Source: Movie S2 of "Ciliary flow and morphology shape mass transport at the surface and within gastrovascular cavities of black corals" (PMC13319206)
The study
The authors compare two black coral species from Gran Canaria, the bushy, branched Antipathella wollastoni and the whip-like, unbranched Stichopathes sp. They film water flow from colony scale down to the scale of cilia, measure oxygen around the tissue, and ask how colony shape and cilia relate to exchange with seawater.

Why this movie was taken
It belongs to the description of flow at the ciliated tissue surface. It shows a living piece of A. wollastoni in seawater containing small tracer particles, analysed by particle tracking velocimetry. The study's flow imaging used non-motile Nannochloropsis microalgae, 2–3 µm across, as tracers; the tracer in this movie is not stated separately. Single panel, greyscale image with software overlay: the circles apparently mark detected particles and the lines their tracks. Line colour probably codes speed, but no colour key is shown. The tissue and the plain grey area are not labelled. No clock or scale bar is visible; frame rate, playback speed and location on the coral are not given. Many frames appear to be duplicates.

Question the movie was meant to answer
How do particles move in the immediate vicinity of the coral's tissue surface, in what directions and at what speeds?

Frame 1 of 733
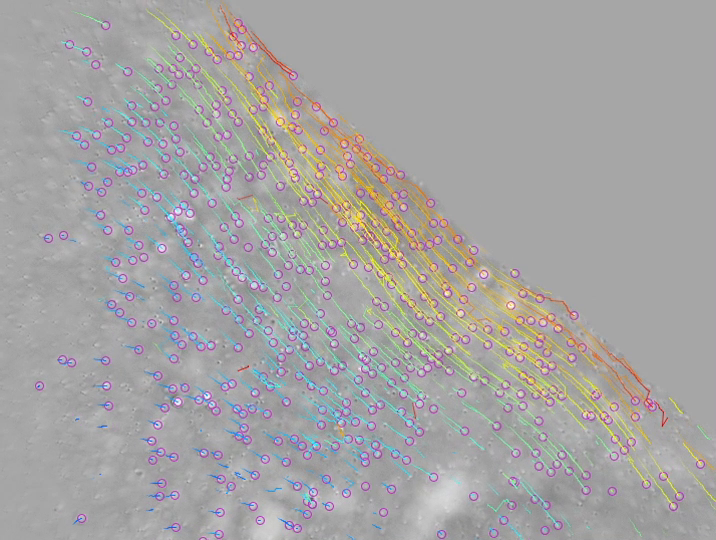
A living piece of *Antipathella wollastoni* is probably driving seawater along its surface with epidermal cilia. The featureless area is most likely coral tissue, perhaps masked for analysis, and the particle-filled area the adjoining water. In other ciliated tissues, an asymmetric beat with effective and recovery strokes moves fluid one way (tracheal cilia, PMC6197291). In a stony coral, ciliary vortices evened out oxygen extremes at the tissue surface without changing the overall oxygen flux (PMC7200650). The tracers, if they are the non-motile microalgae used in the study, cannot swim, so their paths report water motion and test how far ciliary pumping reaches.

The current already appears established: long, nearly parallel tracks follow the tissue margin, while those farther out are shorter and fall at the other end of the apparent speed scale. Fast flow beside the tissue, fading outward, suggests a moving ciliated wall; an outside current passing a passive wall would be slowest there. The cilia themselves are not resolved. Distant tracks tilt toward the margin, so the near-surface stream may be drawing in outer water. If circles mark current positions, most particles run the same way along the tissue, which later frames must confirm. A few jagged tracks are probably linking errors rather than eddies.

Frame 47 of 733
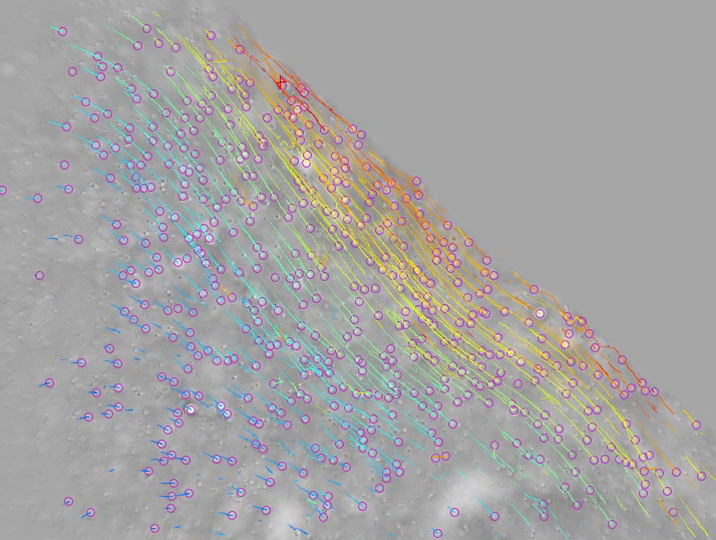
The cilia, if they are the driver, keep propelling seawater along the tissue in one sustained direction. Recognisable particles now confirm this, because they advance downstream with their circles at the leading ends of their tracks, and none of those that can be followed reverses. A bright particle near the margin travels roughly three to four times as far as bright ones in the outer water, so the speed gradient suggested by the tracks is real. Absolute speed cannot be read without a scale or clock.

The stream shows no obvious pulsing at this sampling. Many cilia beating out of phase would probably smooth their individual strokes into such a steady current, but beating is not visible.

Outer particles still creep obliquely toward the tissue, supporting inflow from the surrounding water. Farther downstream, some fast tracks bend away from the margin, so the stream may also carry used water off the surface. That would renew water beside the tissue, although exchange itself is not measured here.

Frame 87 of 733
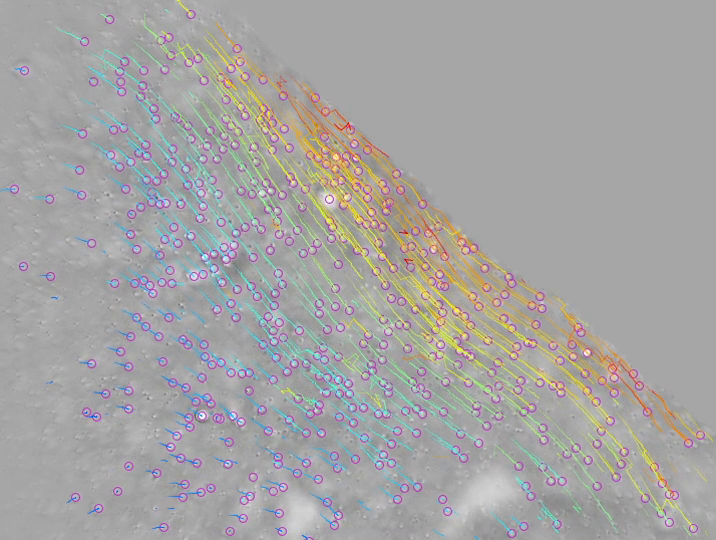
The coral surface, probably through its ciliated epidermis, keeps dragging seawater the same way, and the flow looks steady. Particles followed across the interval show how the drive fades: one close to the tissue covers about four times the distance of those far out, with intermediate displacements between. This graded decline fits viscous coupling from a moving wall to successive water layers.

The current is not strictly parallel to the surface. A large bright particle, well upstream, travels with the stream yet ends farther from the tissue, so outward motion is not confined to the downstream bend I described earlier. Meanwhile, distant particles still drift obliquely toward the coral. These two motions converge between the fast and slow zones, so some water may leave through the unseen depth of the sample; the large particle's changing halo could reflect depth movement, but defocus alone cannot prove it. Such mixing would probably help exchange water near the tissue. The small zigzags that appear are most likely tracking errors, as neighbouring particles continue smoothly.

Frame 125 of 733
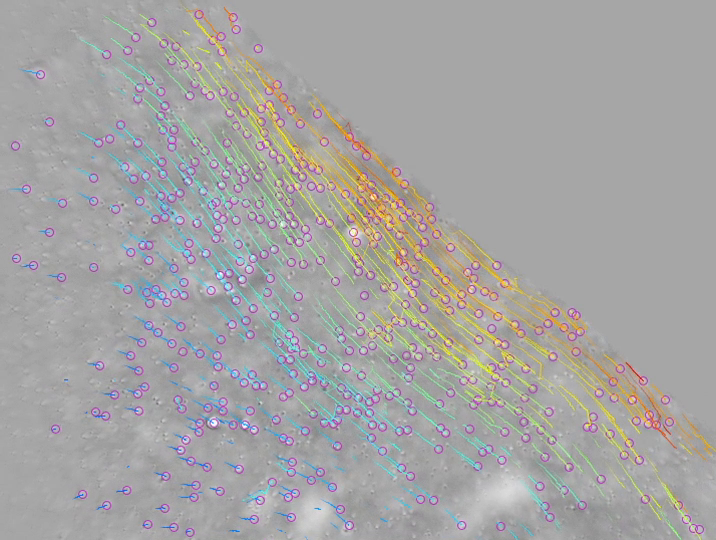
The coral, probably through its cilia, keeps the same steady current going, and this interval shows best how outer water joins it. Far from the tissue, slow particles head for the surface at a steep angle. The most remote ones, on the downstream side, move almost straight toward it, with little motion along it. Midway in, a pair of bright particles already runs nearly parallel to the tissue and about twice as fast. This turning and speeding up suggests entrainment: as the surface stream carries water away, surrounding water is pulled in to replace it, probably supplying fresher seawater.

The large bright particle moves about three times as far as a bright outer one and still does not close on the tissue. Its halo changes little, so it adds no support for my idea of depth movement. Downstream, the tissue edge bends away while many tracks run straighter, so the curved coral surface may help the stream separate from the margin and carry water outward.

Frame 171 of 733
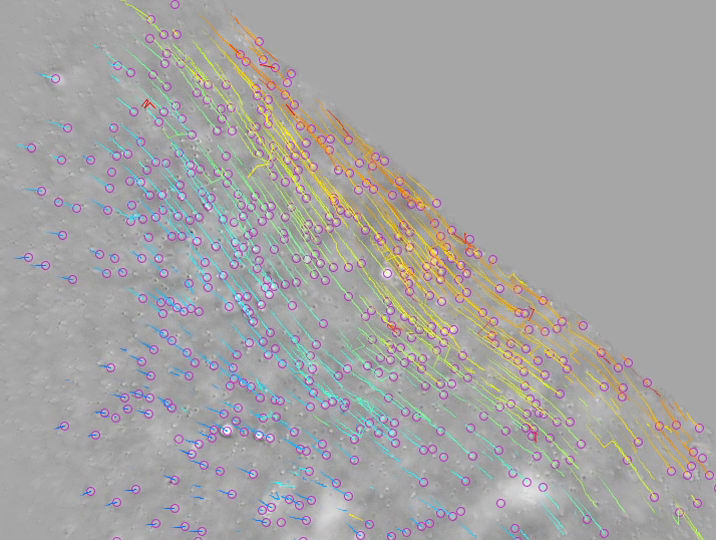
The coral surface, probably through its cilia, drives the current at an unchanged pace: the large bright particle advances in nearly even steps and covers about three times the distance of the bright pair in the outer water. That regularity again fits many cilia beating out of phase, although a beat faster than the sampling would be missed.

The large particle also drifts farther from the tissue, beside a nearly straight stretch of margin. The bend in the tissue edge, which I invoked earlier, therefore cannot be the only cause of outward flow. Remote particles keep creeping inward and then turn downstream where they meet the outward-slanting layers. None that I can follow crosses the fast stream to the surface, so my suggestion that inflow supplies fresher seawater holds more safely for the stream's outer side than for the tissue itself. Exchange with the innermost layer probably depends on water entering from upstream, motion in depth, and diffusion.

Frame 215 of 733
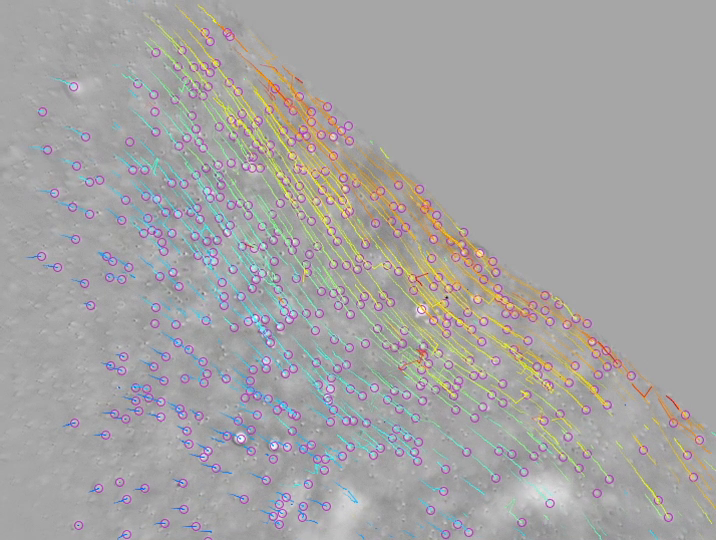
The coral surface, still probably through its cilia, keeps the current steady, and the stream seems to widen toward the middle of the view. The large bright particle slips slightly farther from the tissue yet does not slow: its steps stay nearly even, and it still covers about three times the distance of the bright outer pair. If fast and slow layers lay parallel to the tissue, outward drift would carry it into slower water. Holding its pace suggests that the fast layer reaches farther out here, probably because a longer stretch of driven surface drags on water in the middle of the view than at its upstream end.

The most remote particles still approach the tissue about as fast as they move along it, while the bright pair runs mostly downstream. A widening, quickening stream absorbs some of this inflow, but not all: in the plane seen, more water still converges on the stream than the speeding up carries off, so some probably leaves in depth. For the coral, the pumping probably moves more water past the tissue than the innermost layer alone, though renewal at the surface remains unmeasured.

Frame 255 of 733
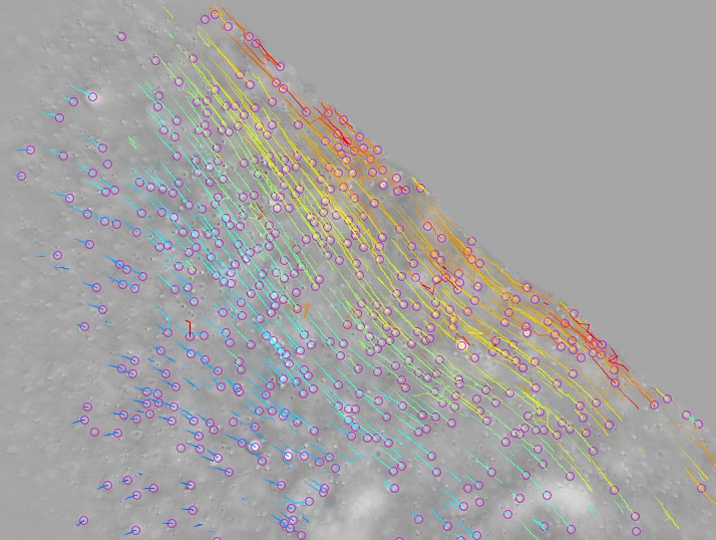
The coral surface, probably through its cilia, keeps the established current running, and more tracers now mark its fastest layer beside the tissue. Smooth tracks at the fast end of the apparent speed scale multiply along the upstream margin. Water farther out does not speed up with them: the large bright particle again covers about three times the distance of the bright outer pair. So stronger ciliary beating is probably not the cause. More likely, additional tracers are passing close to the tissue, sampling water nearer the moving surface. The equally fast-coded jagged tracks downstream are probably linking errors.

A bright outer particle upstream travels about as far as a bright cluster downstream, although the cluster lies somewhat farther from the tissue. The upstream particle also slants more toward the coral. This supports a stream that draws in water and thickens along the surface, though tissue shape and particle depth could contribute. The large particle's halo tightens, a weak hint of motion in depth.

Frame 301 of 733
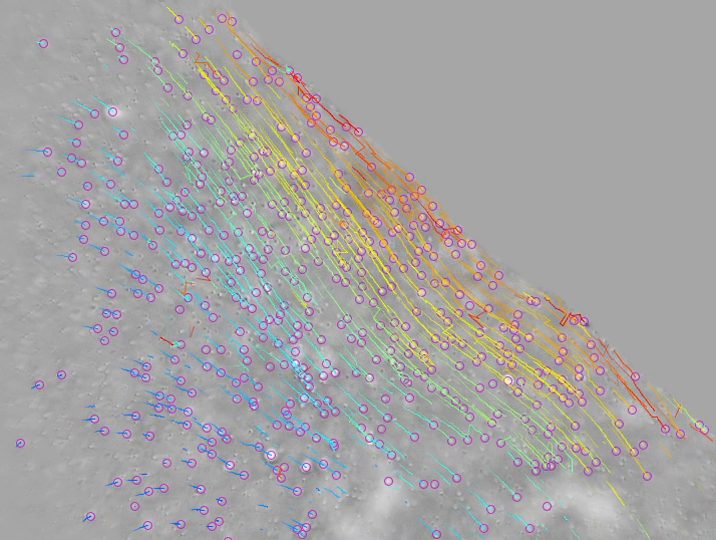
The coral surface, still probably through its cilia, keeps driving the stream without a visible change in pace. The large bright particle advances in even steps, about three times as far as the bright outer pair. It now runs almost parallel to the tissue and roughly holds its distance, so the outward drift I described earlier is not uniform along the coral; local tissue shape probably steers it.

The stream still appears to thicken downstream. The bright mid-stream cluster lies clearly farther from the tissue than the bright upstream particle, yet moves at least as far. My remark that this upstream particle slants toward the coral no longer holds, because it now runs nearly along the margin. Inflow is clearer in the remotest downstream water, where slow particles still head mainly toward the tissue.

Smooth fast-coded tracks persist beside the upstream margin, again placing the drive at the surface. Any link to oxygen or waste exchange remains inference.

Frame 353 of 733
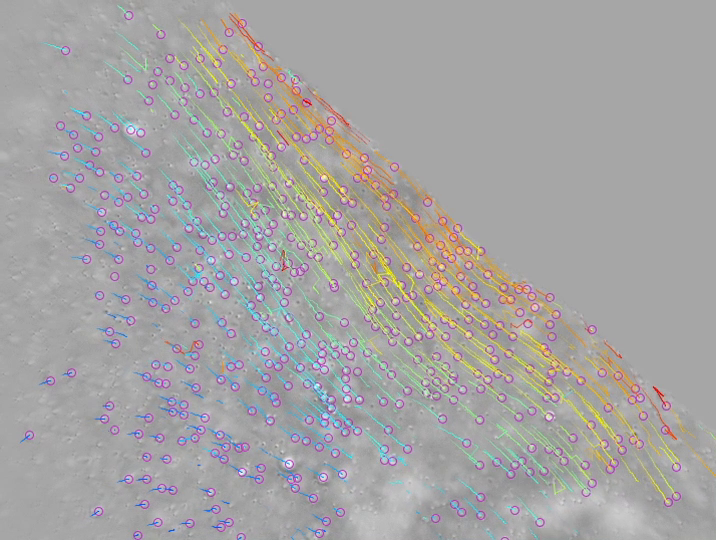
The coral surface, probably through its cilia, still drives the stream at an unchanged pace, and it now clearly keeps outer water turning into that stream. The remotest downstream particles creep almost straight toward the tissue, covering about a fifth of the large bright particle's distance. Nearer in, the bright outer pair has turned more downstream, while the large particle runs essentially parallel to the margin, again almost three times as far as the pair.

This curved path fits entrainment, but it could also be one side of a larger vortex. In stony corals, epidermal cilia are known to drive such vortices (PMC7200650). No return flow is visible here, so the choice stays open. It matters because recirculation would bring some used water back, whereas open inflow would supply fresh water.

The bright cluster downstream again outpaces the bright upstream particle despite lying farther out, supporting downstream thickening of the stream.

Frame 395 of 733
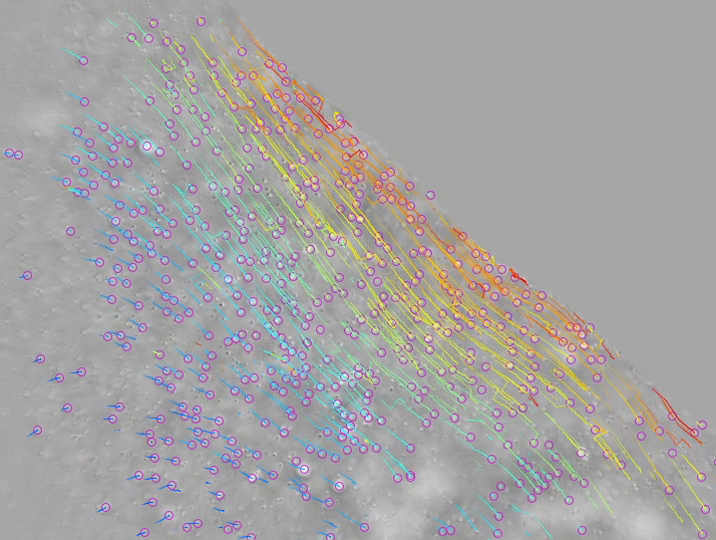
The coral surface, probably through its cilia, drives the stream at an unchanged pace while outer water keeps turning into it. The large bright particle advances in even steps, about three times as far as the bright outer pair and five to six times as far as the remotest downstream particles.

The outer pair, mostly running downstream, still edges inward, and it is itself speeding up: its members now travel roughly 15 to 25% faster than at the start, as they come closer to the tissue. The stream thus accelerates the water it takes in.

The large particle now slants slightly away from the tissue, so my description of it as parallel does not hold for this downstream stretch. Fast and slow layers therefore squeeze together; water squeezed between them must speed up downstream or leave in depth. At equal distance from the tissue, tracers on this stretch do not run faster farther downstream, so some loss in depth is the likelier outlet.

The remotest downstream particles head almost straight toward the coral, but none that I can follow turns back upstream. That still fits either entrainment or the inflowing limb of a vortex centred outside the view, leaving the source of the water, fresh or recirculated, unresolved.

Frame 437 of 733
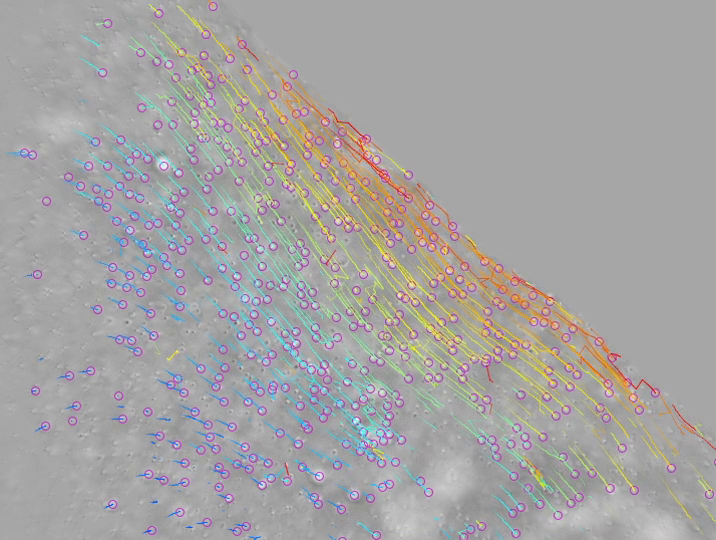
The coral surface, probably through its cilia, drives the stream without visible change: the large bright particle again advances evenly, almost three times as far as the outer pair and four to six times as far as the remotest particles. At the small scales of ciliary flow, viscosity normally stops water within a fraction of a second once the drive ceases, so this steadiness probably means continuous beating, not coasting.

Single particles nevertheless speed up as the stream takes them. The bright upstream particle, which earlier approached and then ran along the margin, now slants slightly away and travels about a quarter faster than during its approach, although it lies about as far from the tissue. That bend and gain fit inflow being carried round into a stream that strengthens along the coral. The bright cluster keeps its own pace, so the upstream particle has now drawn level with it; matching from farther out still supports a thicker stream downstream.

The remotest downstream particles head mainly toward the tissue. No upstream return appears, leaving entrainment or a larger vortex possible.

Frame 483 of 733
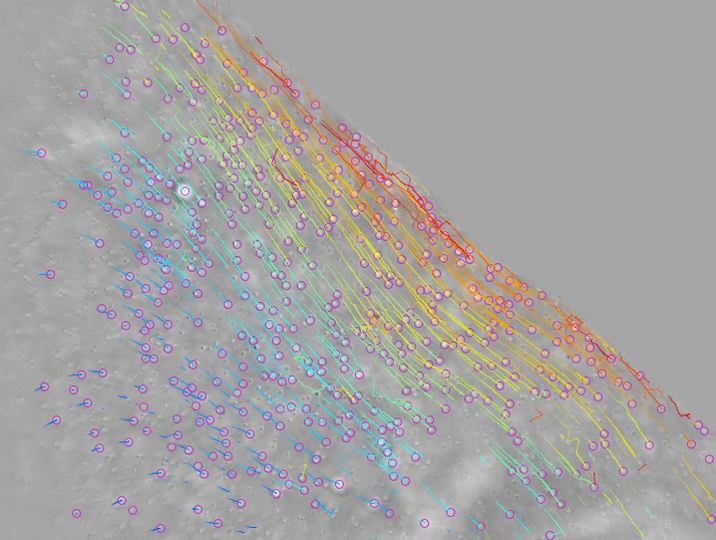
The coral surface, probably through its cilia, keeps the current at an unchanged pace; displacements look larger everywhere only because fewer frames are repeated. The longer run of smooth fast-coded tracks now bordering the upstream margin therefore probably means that more tracers are passing close to the moving surface, not that the cilia are beating harder.

The bright upstream particle now travels about a third faster than during its approach, at nearly the same distance from the tissue. It has not simply moved into a closer, faster layer; the stream itself strengthens along this part of the coral. The bright cluster lies about a third farther from the tissue than this particle, yet travels just as far, so the stream also still reaches farther out downstream. Beyond it, the remotest particles cover only about a third of the cluster's distance, heading mainly toward the coral.

I can no longer follow the large reference particle with confidence. None of the bright particles I can follow outside the fast layer reaches the tissue; they are swept past or turned downstream. The current therefore probably brings particles near the coral without itself delivering them onto the surface, although the innermost contacts are unresolved.

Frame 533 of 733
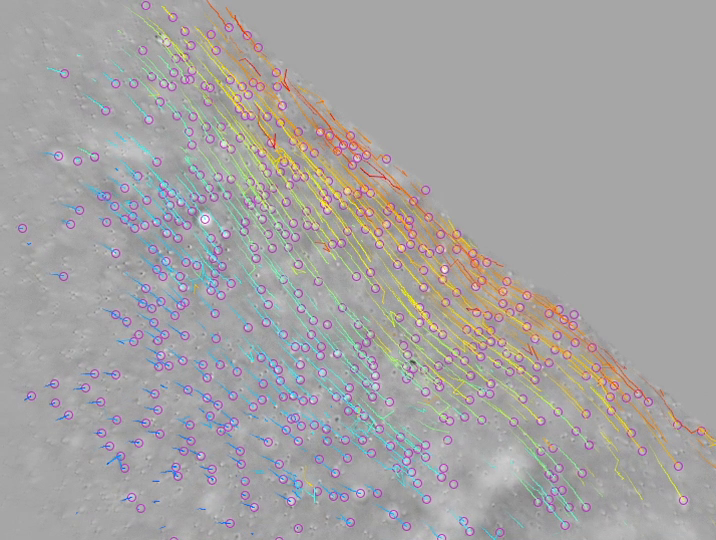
The coral surface, probably through its cilia, keeps the stream at an unchanged pace. The bright upstream particle again advances in even steps, while the long run of smooth fast-coded tracks along the upstream margin breaks up and thins. With no slowing farther out, this supports my reading that those tracks come and go as tracers pass near the surface, not as ciliary beating changes.

A dark, irregular fragment midway across the stream travels about 1.7 times as far as the bright particle, which lies farther from the tissue, again fitting a drive that fades outward. Both slant slightly away from the margin. The fragment also changes outline, perhaps tumbling because its tissue side is dragged faster.

The remotest particles cover about a third of the bright particle's distance. Inflow is not limited to downstream water: an outlying upstream particle also moves inward as well as along the coral. Inward supply therefore appears broad, although its origin remains unknown.

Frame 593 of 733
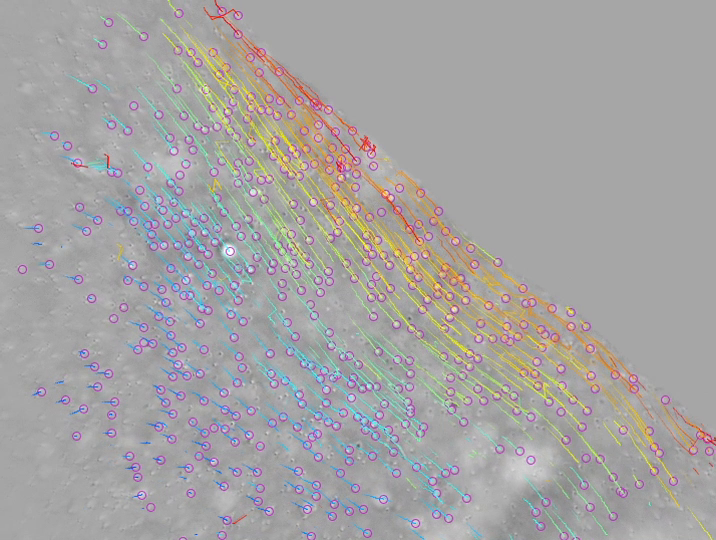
The coral surface, probably through its cilia, holds the stream at an unchanged pace: the bright upstream particle still advances in even steps. Smooth fast-coded tracks are again plentiful along the upstream margin, after thinning in the last interval, without any clear speeding up farther out. Their return strengthens the reading that they follow tracer supply near the surface rather than ciliary effort.

A smaller bright particle closer to the tissue travels about 1.4 times as far as the bright one and moves outward more strongly. The gap between them narrows while the remotest particles still creep inward, covering only about a quarter to two-fifths of the bright particle's distance. Layers therefore squeeze together here too. Along this upstream half, tracers at equal distance from the tissue run about a fifth faster by the middle of the view, so the squeezed water is partly carried off by acceleration. This does not balance the convergence in the plane seen, and the rest probably leaves in depth.

One fast-coded jagged knot stays fixed beside the tissue. A trapped particle jostled by cilia could cause it, but a similar zigzag appears in slow outer water, so tracking error is likelier.

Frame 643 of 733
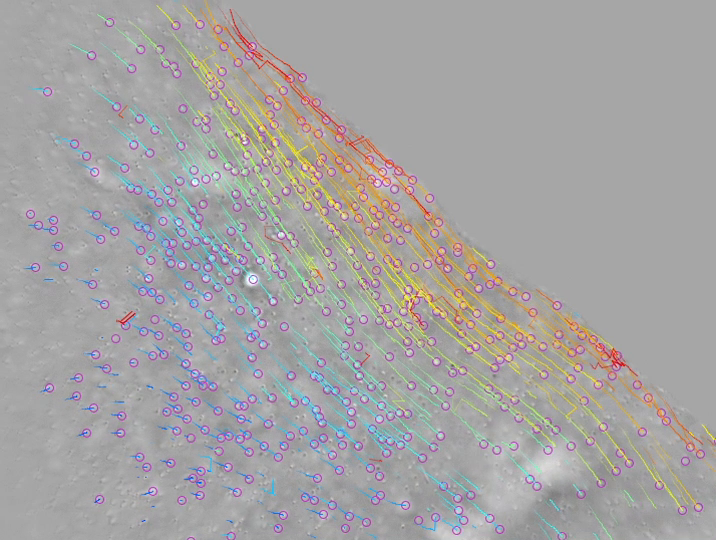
The coral surface, probably through its cilia, keeps the stream at an unchanged pace. The bright particle advances in nearly even steps, and the smaller bright one closer to the tissue again travels about 1.4 times as far. That repeated ratio suggests a stable speed gradient between these layers. Both slant away from the margin, the inner one more steeply, so the layers keep converging here.

The jagged knot beside the tissue stays in place for part of the interval and then fades, while new zigzags form close by and smooth tracks run past. Similar knots appear farther downstream along the margin, and an angular track appears in midstream and stays put while the smaller bright particle moves smoothly past. Linking errors therefore remain likelier than trapped particles or local bursts of beating.

The remotest particles still cover about a quarter to two-fifths of the bright particle's distance. Those farther downstream move mainly toward the tissue, but none I can follow turns upstream, leaving entrainment and a larger vortex unresolved.

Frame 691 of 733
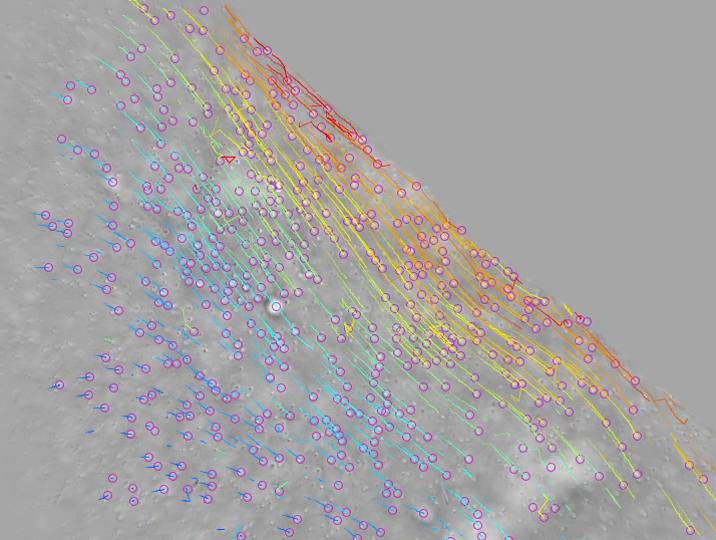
The coral surface, probably through its cilia, maintains the stream at an unchanged pace, and three particles now sample how its drive spreads across successive layers. An irregular fragment nearest the tissue travels about 1.6 times as far as the large bright particle, and the smaller bright one between them about 1.3 times as far, all in nearly even steps. Because the three are roughly equally spaced, speed falls almost evenly across this part of the stream, as expected when viscosity passes momentum outward. Such shear would probably stretch any patches of oxygen-poor water along the coral, leaving diffusion shorter distances to cover.

The gap between the two outer particles still narrows slightly, but that between the inner two barely changes, so my statement that layers converge applies here mainly to the outer stream. The remotest particles still creep inward at about a quarter to two-fifths of the large particle's pace, and none I can follow turns upstream. The jagged tracks beside the downstream margin and in midstream largely vanish without any disturbance to the surrounding flow, again pointing to linking errors.

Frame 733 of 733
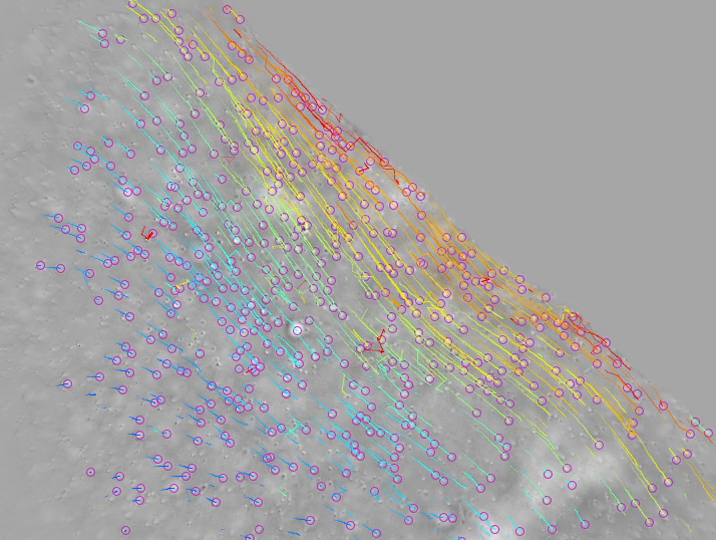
The coral surface, probably through its cilia, keeps the stream at an unchanged pace to the movie's end. The large bright particle advances in nearly even steps, and the irregular fragment closer to the tissue again travels about 1.6 times as far. The fragment also moves outward more strongly, narrowing the gap by roughly a tenth, so convergence is not limited mainly to the outer stream, as I said last time.

The remotest particles still creep inward at about a quarter to two-fifths of the large particle's pace. Jagged fast-coded tracks reappear at the margin, in midstream and even among slow outer particles that continue smoothly, as expected from linking errors.

Altogether, the movie shows a one-way current whose midstream speed stays within about 5%, fastest in a band beside the tissue, that turns outer water downstream and accelerates it. The bright particle now travels about one and a half times as fast as when it was approaching the stream, though it lies no closer to the tissue. This probably sweeps dissolved oxygen and wastes along the coral, but cilia, exchange and the water's origin remain unseen, and no return flow separates entrainment from a larger vortex.

